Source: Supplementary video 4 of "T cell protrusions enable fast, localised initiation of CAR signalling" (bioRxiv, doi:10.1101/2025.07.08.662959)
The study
The authors film living Jurkat T cells carrying a HER2-specific chimeric antigen receptor (CAR) as they meet HER2+ SK-BR-3 breast cancer cells, and measure signalling proteins in different parts of the T cell membrane.

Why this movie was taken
It shows the image analysis pipeline (CellProfiler) applied to a confocal time-lapse of one encounter. Six panels. Top left: segmented protrusions in colour over the grey T cell membrane signal; colours probably separate individual objects (not stated). Bottom left: Jurkat (blue, inferred from the other panels) and SK-BR-3 (grey) masks. The other four show white masks of the T cell membrane: protrusions contacting or not contacting the target (top), and main body plasma membrane (PM) contacting or not contacting (bottom). Contact means overlap with the SK-BR-3 mask. The membrane signal is probably HER2-CAR-GFP with the membrane marker SNAP-CAAX. No clock or scale bar; similar films used 4 or 15 s per frame, and many file frames are repeats.

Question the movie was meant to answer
Which parts of the T cell membrane touch the target cell, and how does this change over time?

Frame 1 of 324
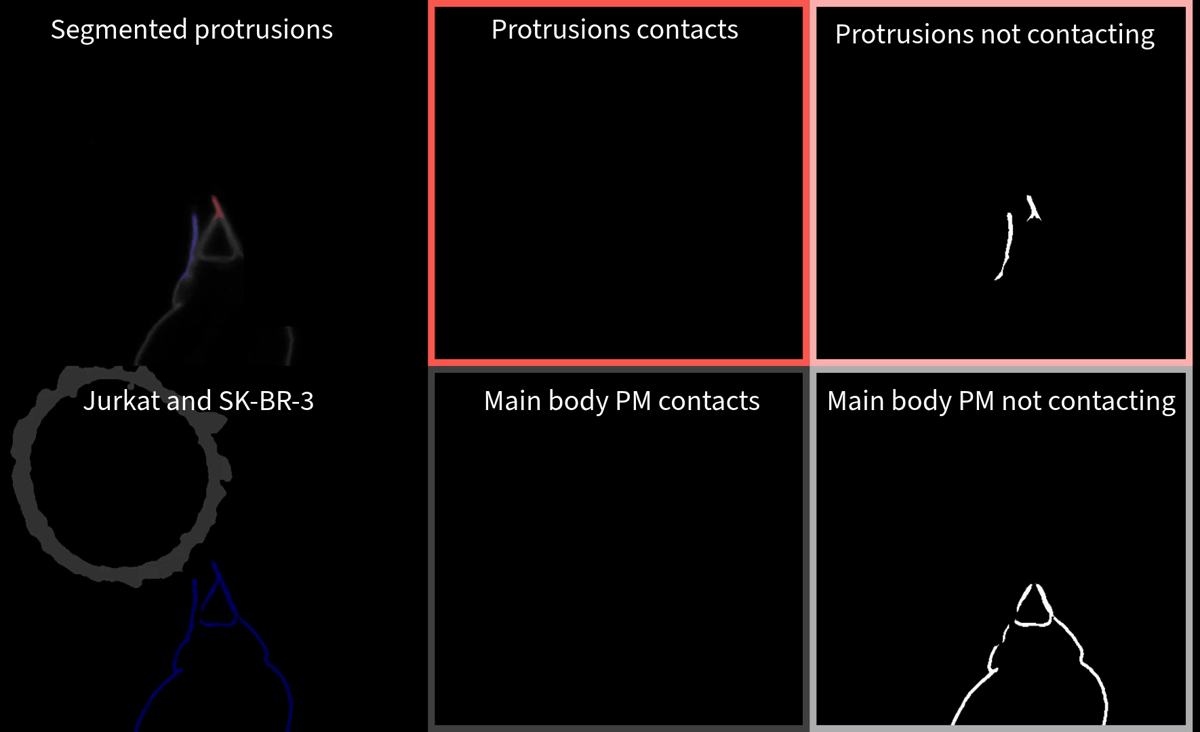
A Jurkat T cell carrying a HER2-specific CAR is approaching a HER2+ SK-BR-3 breast cancer cell but has not yet touched it in this optical plane. T cells survey other surfaces with actin-driven protrusions, microvilli and filopodia, which can cross the gap before the cell body does. In other work, receptor binding at such close contacts triggers phosphorylation of the receptor's signalling tails, partly because the large phosphatase CD45 is pushed out; the T cell then spreads over the target and forms a synapse. The CAR couples HER2 binding to that machinery, so where membrane first meets HER2 may decide where signalling starts. The movie therefore sorts T cell membrane into protrusions and main body, each touching or free.

For now both contact masks are empty and all segmented membrane is free. The T cell, only partly in the field, tapers toward the target's side and carries two protrusions: a long, thin one along the flank nearer the SK-BR-3 cell, and a short one at its apex. The closed loop beneath the apex is probably a membrane fold or small lamellar extension cut in cross-section, which the analysis counts as main body. This lopsided shape suggests a polarised, probing cell, though one frame cannot show movement. The target is a rounded cell, its membrane mask forming a ring with a few small projections.

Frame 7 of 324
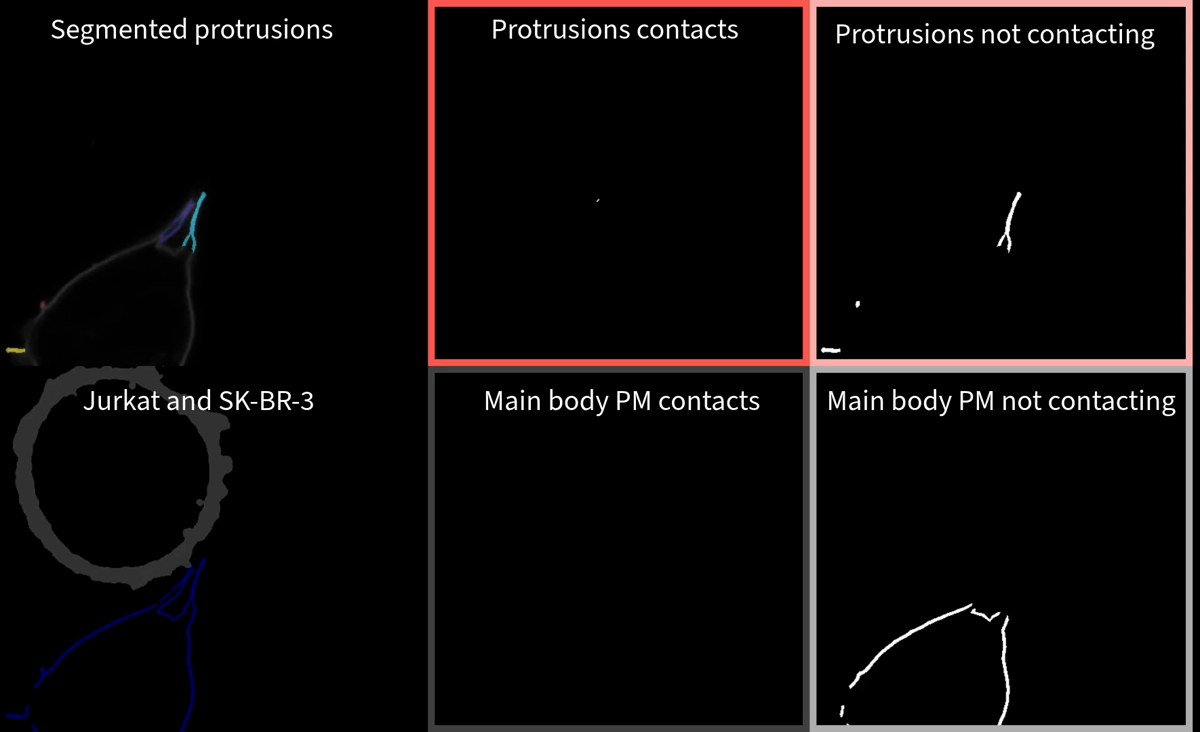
The T cell has made its first detected contact with the SK-BR-3 cell, through a protrusion tip rather than its body. A single speck appears in the protrusion-contact mask, where the apical protrusion nearer the target meets its edge, while the main-body contact mask stays empty. A tip this fine could bring a few CARs within reach of HER2, but overlap of masks does not prove binding.

The cell body has swung beneath the target while its apex stayed close to the same place, and its near flank is now broad and smooth. This fits a crawling, actin-driven cell pivoting around its leading tip, though it is too early to say the tip is anchored. The apex now bears two protrusions, one still free, joined by a scooped base. The earlier closed loop was therefore probably a changing apical fold. The touching protrusion's shaft appears in neither protrusion mask, so the masks under-represent its membrane.

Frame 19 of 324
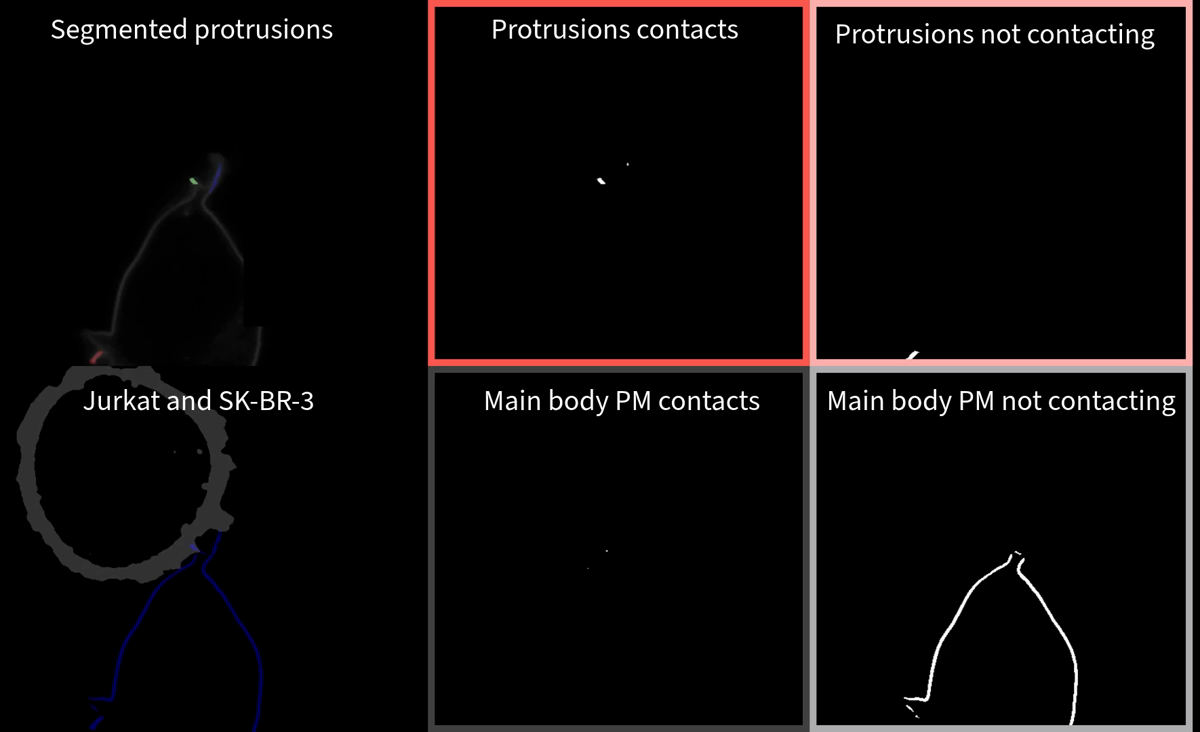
The T cell keeps its contact with the SK-BR-3 cell, still mainly through protrusions, but does not steadily enlarge it. The protrusion-contact mask grows from a speck to a short segment, then shrinks to a small patch close to the first touch. A new speck farther up the target's edge marks where the other apical protrusion, free before, now meets it. The first main-body contacts also appear, but they are a few pixels that shift position, so the body is at most grazing HER2-bearing membrane.

Meanwhile the body swings back out from beneath the target and narrows, while the apex advances along the target's edge and draws into a slim neck. Keeping a touch near its first site through such a swing makes adhesion at the tips more plausible, with body movement perhaps stretching the neck, though active extension could look similar.

The SK-BR-3 mask gains a projection where the second protrusion touches. The target may be extending or being pulled, unless T cell signal leaks into its mask. That protrusion's shaft is again missing from both protrusion masks.

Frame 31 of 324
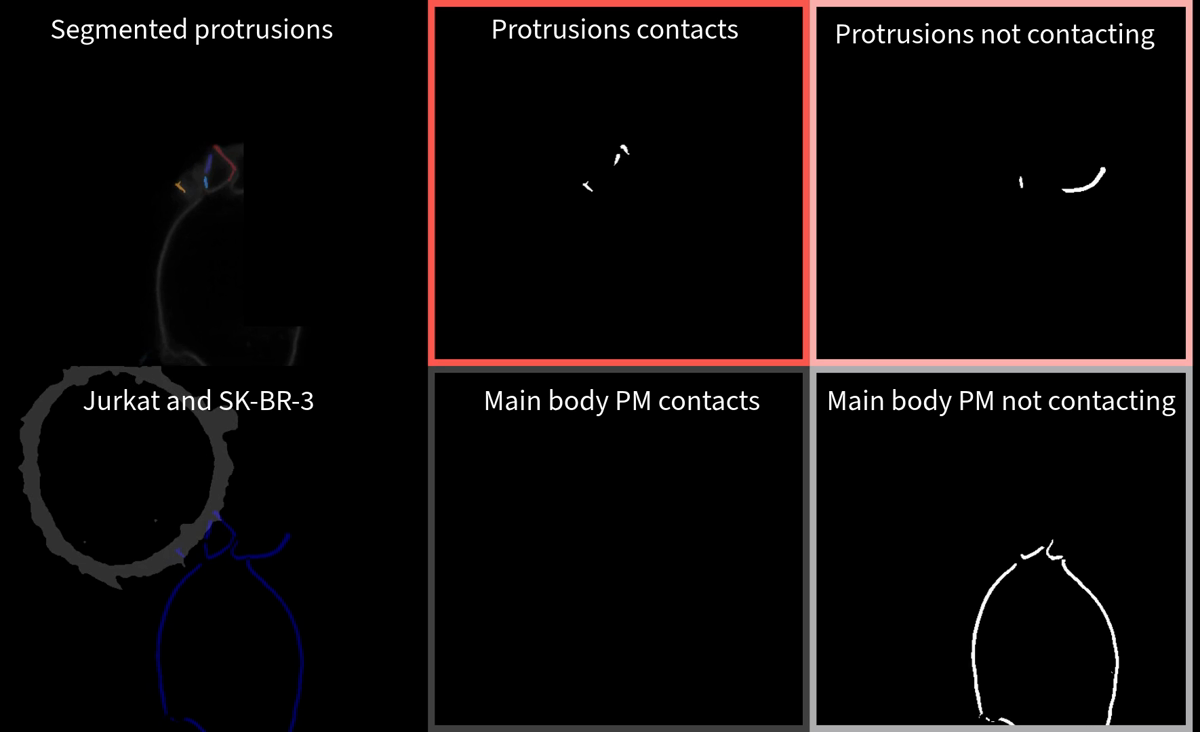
The T cell still touches the SK-BR-3 cell only through protrusions, and it now does so at more points. The protrusion-contact mask shows a cluster of marks where the apical protrusions reach the target, plus a separate one lower on its edge. The main-body contacts have vanished, which fits brief grazing.

The body keeps moving sideways from beneath the target and rounds up, while fine processes bridge the gap. Two enclose a loop of space, and dim membrane lies around and between them, so some are probably ridges or edges of a sheet rather than separate filopodia. A new protrusion on the side away from the target lengthens into a long free curve, so outgrowth, probably by actin polymerisation, is not confined to HER2-bearing membrane. The upper contact stays at nearly the same place on the target while the lower one shifts, which suggests one lasting foothold with probing beside it, not yet a spreading synapse.

The apical neck has broadened despite the continued sideways movement, which weakens my earlier stretching idea. The target's projection there has also gone, so any pulling was transient.

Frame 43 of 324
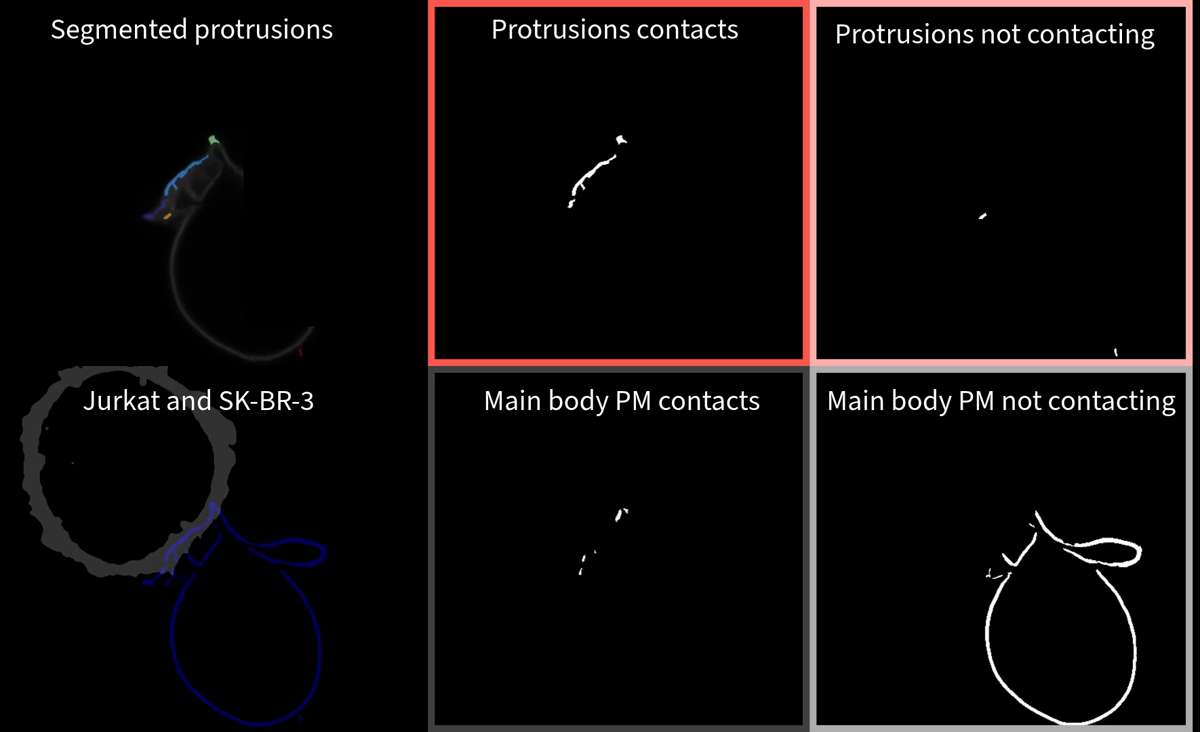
The T cell spreads a sheet of membrane along the SK-BR-3 surface, turning scattered touches into a nearly continuous line of contact. Detected contact first gathers at the apex, but by then the membrane image already shows a broad, dim sheet overlapping the target below it, which the masks miss. The contact line then appears along that sheet's target side. The analysis counts it as protrusion, but a lamella is more likely than a row of fine processes; dim membrane and a fold link it to the body. Main-body contact is only specks. Actin-driven spreading after CAR-HER2 binding could lay the sheet down, or part of it could be entering the optical plane.

The rear, previously outside the field, comes into view as the body rounds and draws up toward the target, consistent with contractile retraction. On the far side, the long free curve has become a closed lobe now counted as main body, so it was probably also the edge of a sheet, not a filopodium. The longer contact makes probing alone a poorer description, though its persistence is untested.

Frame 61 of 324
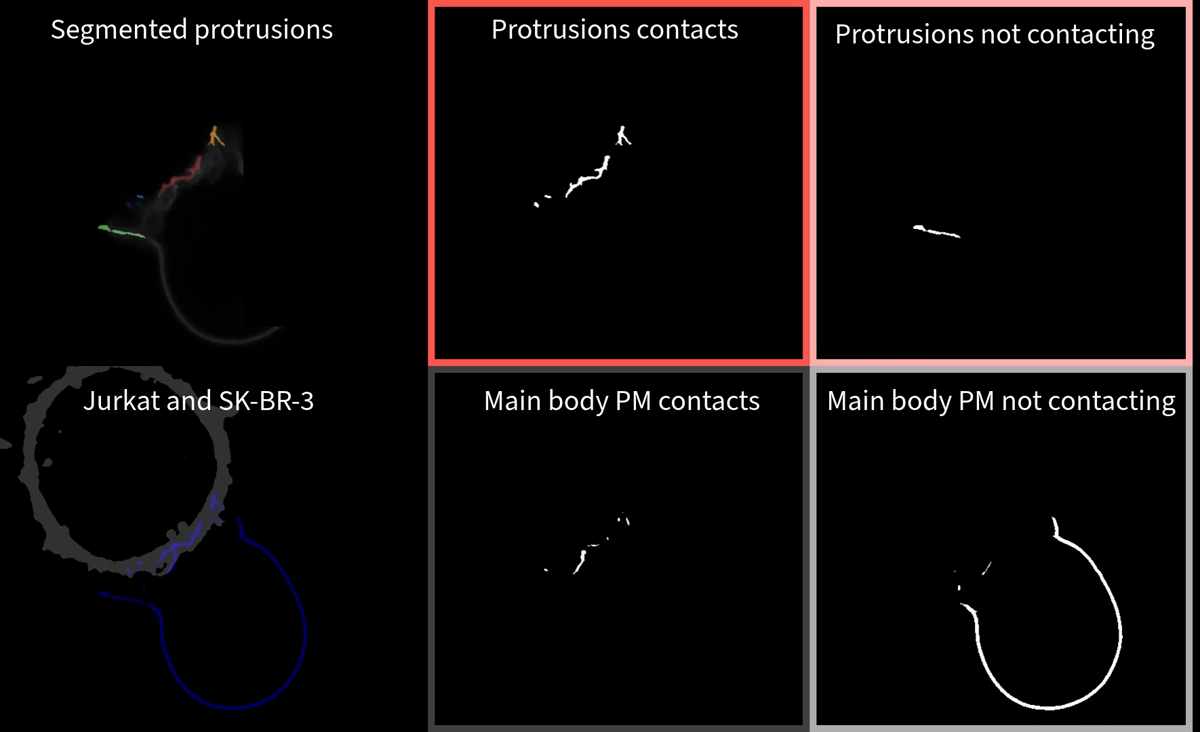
The T cell holds its contact line on the SK-BR-3 cell and brings its body up behind it, so the encounter now looks more like early synapse formation than probing. The line persists throughout, though its outline shifts, and gains specks at its lower end. Its persistence favours real adhesion, probably CAR-HER2 binding, over a chance fold.

The rear keeps advancing and the slim apical neck gives way to a broad front, as expected if actomyosin contraction pulls the body toward an adherent edge. Main-body contact grows only to a short, broken segment, less than half the protrusion length, so protrusions still dominate. Free membrane facing the target nearly vanishes from the masks, but contacts replace only part of it; the blurred, folded front is probably under-segmented.

The far-side lobe shrinks and disappears while a long free protrusion extends beneath the target. By the end, dim membrane fills the space between this protrusion and the contact, so it is probably the lower edge of a new sheet. Protrusive activity may be concentrating around the contact, although the lobe could have left the optical plane.

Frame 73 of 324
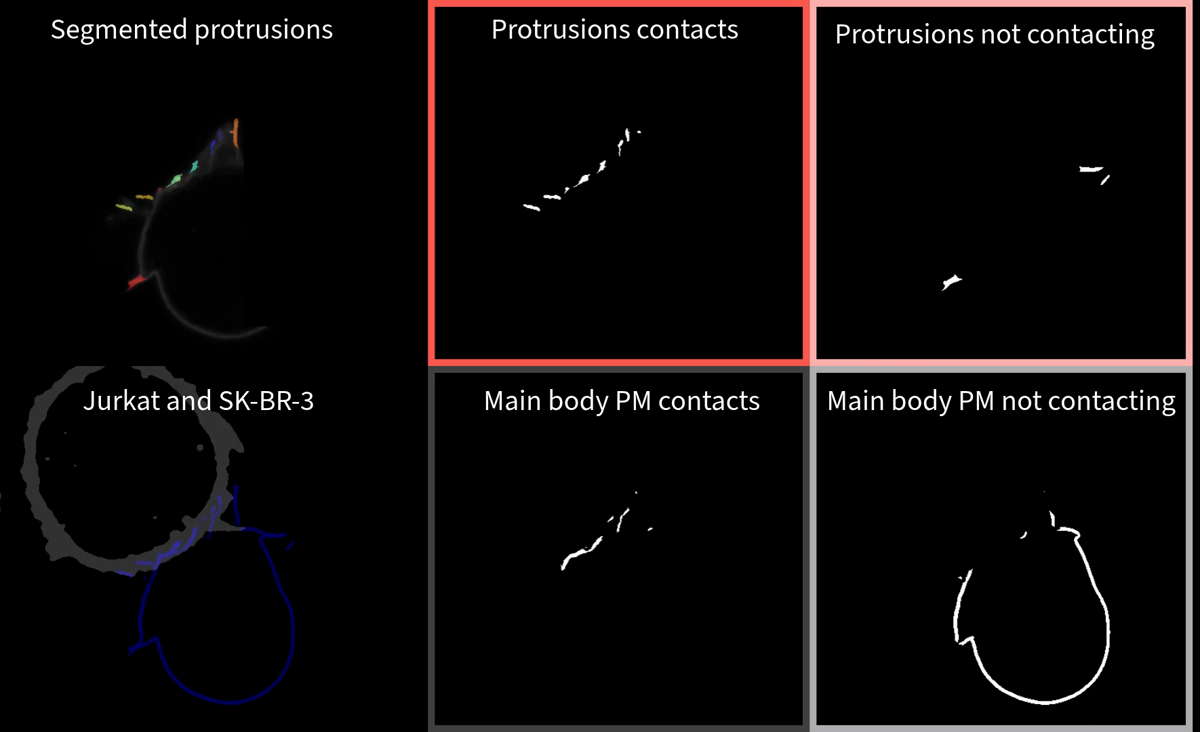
The T cell now presses its main body against the SK-BR-3 cell, so the interface shifts from mostly protrusions toward a mixed, flatter contact. Main-body contact roughly doubles and joins into a longer line, while the continuous protrusion contact breaks into short pieces over a similar span. Protrusions are probably being flattened or absorbed into the advancing front, although the analysis could also be relabelling closely apposed membrane.

The rear advances at about half its earlier pace while the front bulges beneath the target and fills the gap, so this step owes more to forward spreading than to rear retraction. Actin-driven spreading is likely, perhaps helped by cytoplasmic pressure. The long free protrusion shortens to a spur and shifts rearward along the flank, leaving a notch behind the bulge. A dim sheet, absent from the masks, spans from the target toward this spur, so the flank is probably a spreading lamella cut slightly out of focus.

Small free protrusions appear on the opposite shoulder, beside new target projections reaching toward the T cell. The target may be extending or deforming there, with signal bleed-through still possible.

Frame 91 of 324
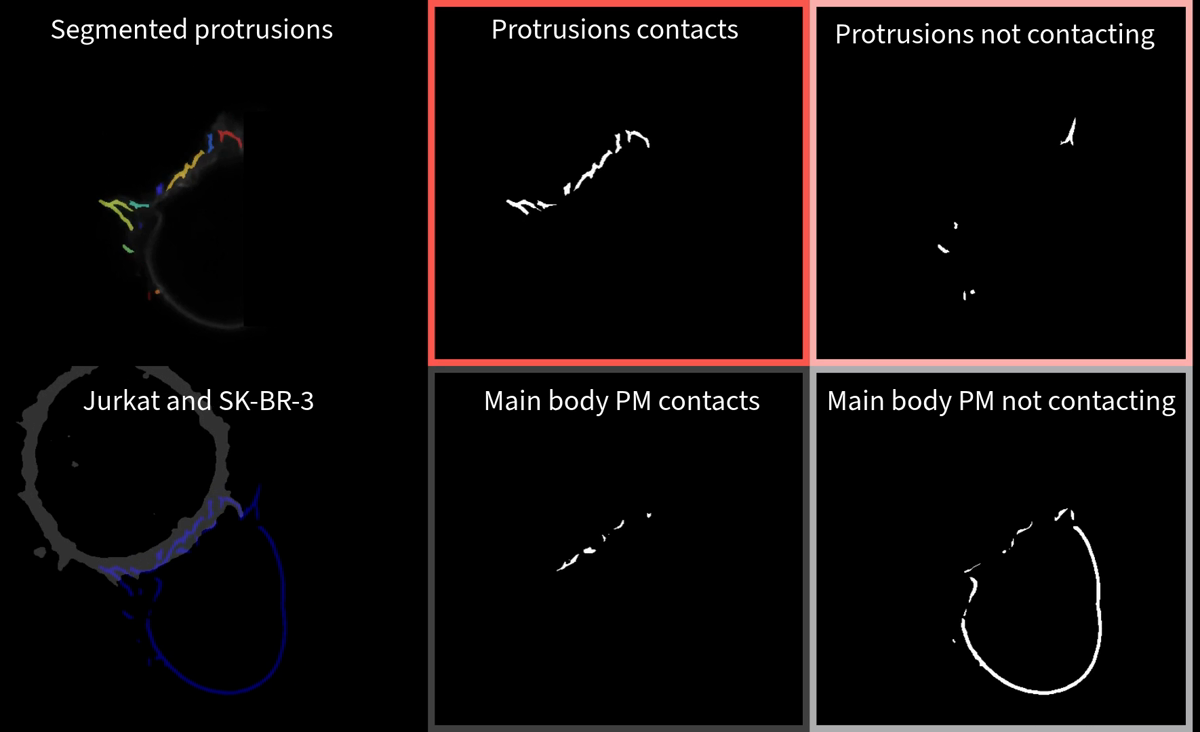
The T cell is now advancing protrusive membrane along the SK-BR-3 cell ahead of its body, rather than replacing protrusions with flat body membrane. Protrusion contact rejoins into longer stretches and nearly doubles in length, while main-body contact breaks into specks. This reverses the shift I described last time, which was probably transient or a relabelling of closely apposed membrane. Free main-body fragments now lie just behind the contact line, so the body seems to follow closely behind a layer of folds or microvilli.

Spreading is clearest at the lower end, where contact fans into branches along the target while body contact stops well short. The small free processes beside it are streaks in the broad, dim sheet along this flank, so a lamella probably leads here. At the opposite shoulder, a finger first lengthens free of the target, then is shorter and forked as a contacting hook bridges the gap. Actin-driven spreading at the synapse rim would explain this, though the target mask follows the hook, so signal bleed-through could exaggerate contact.

Meanwhile the flank spur and its notch smooth out and the rear advances slightly, consistent with protrusion becoming focused at the interface.

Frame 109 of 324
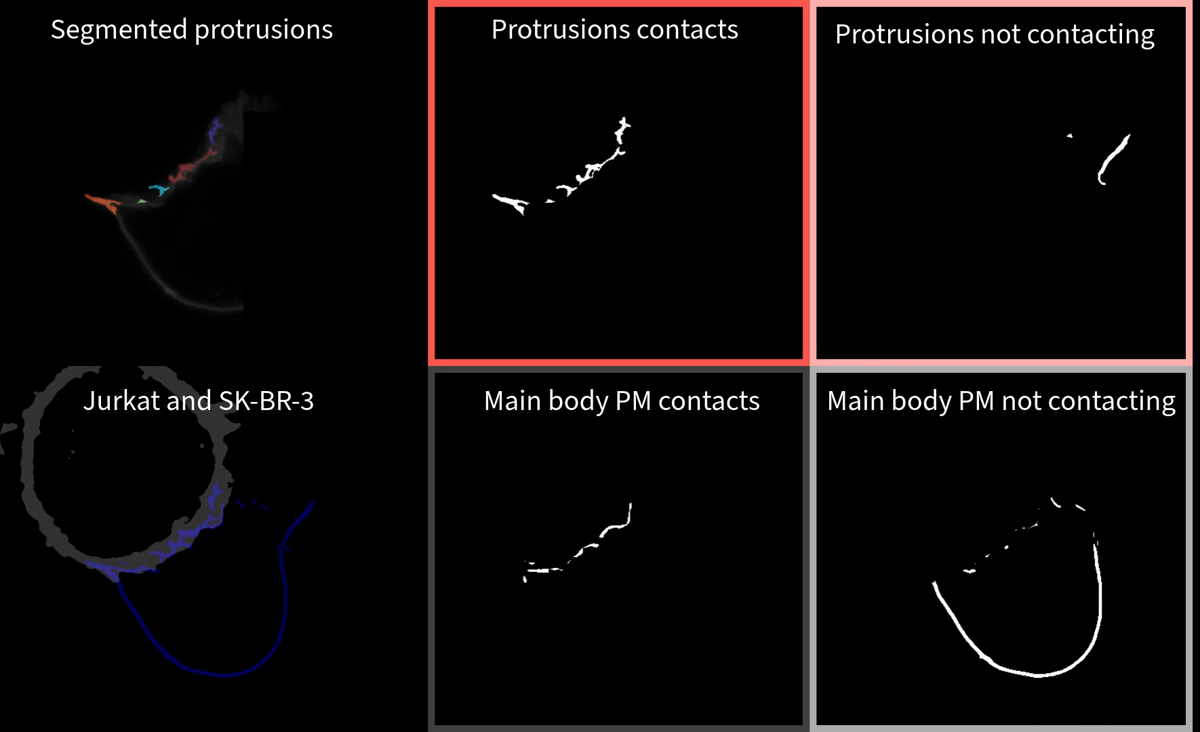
The T cell is now spreading its body out to the rim of the contact, taking the broad-fronted, hemispherical shape typical of T cells on an engaged surface. On the flank below the branched fan, the body margin quickly moves outward into the area the dim sheet occupied, the small free processes there disappear, and the flank then runs straight to the contact edge. The fan and sheet probably established the foothold and cytoplasm filled in behind them, with cortical tension pulling the flank taut; the rear also advances modestly.

Main-body contact reaches this rim almost at once, roughly doubling in length, and later joins into longer stretches, while protrusion contact remains extensive. The body is therefore adding contact alongside the ruffles rather than replacing them, although gaps and free fragments still suggest a folded front.

The opposite shoulder is less settled: its bridging hook persists for a while, then disappears as contact turns up along the target's edge. A long free protrusion now points outward there, so my idea that protrusion was becoming focused at the interface was too strong. It could be a filopodium or a sheet's edge.

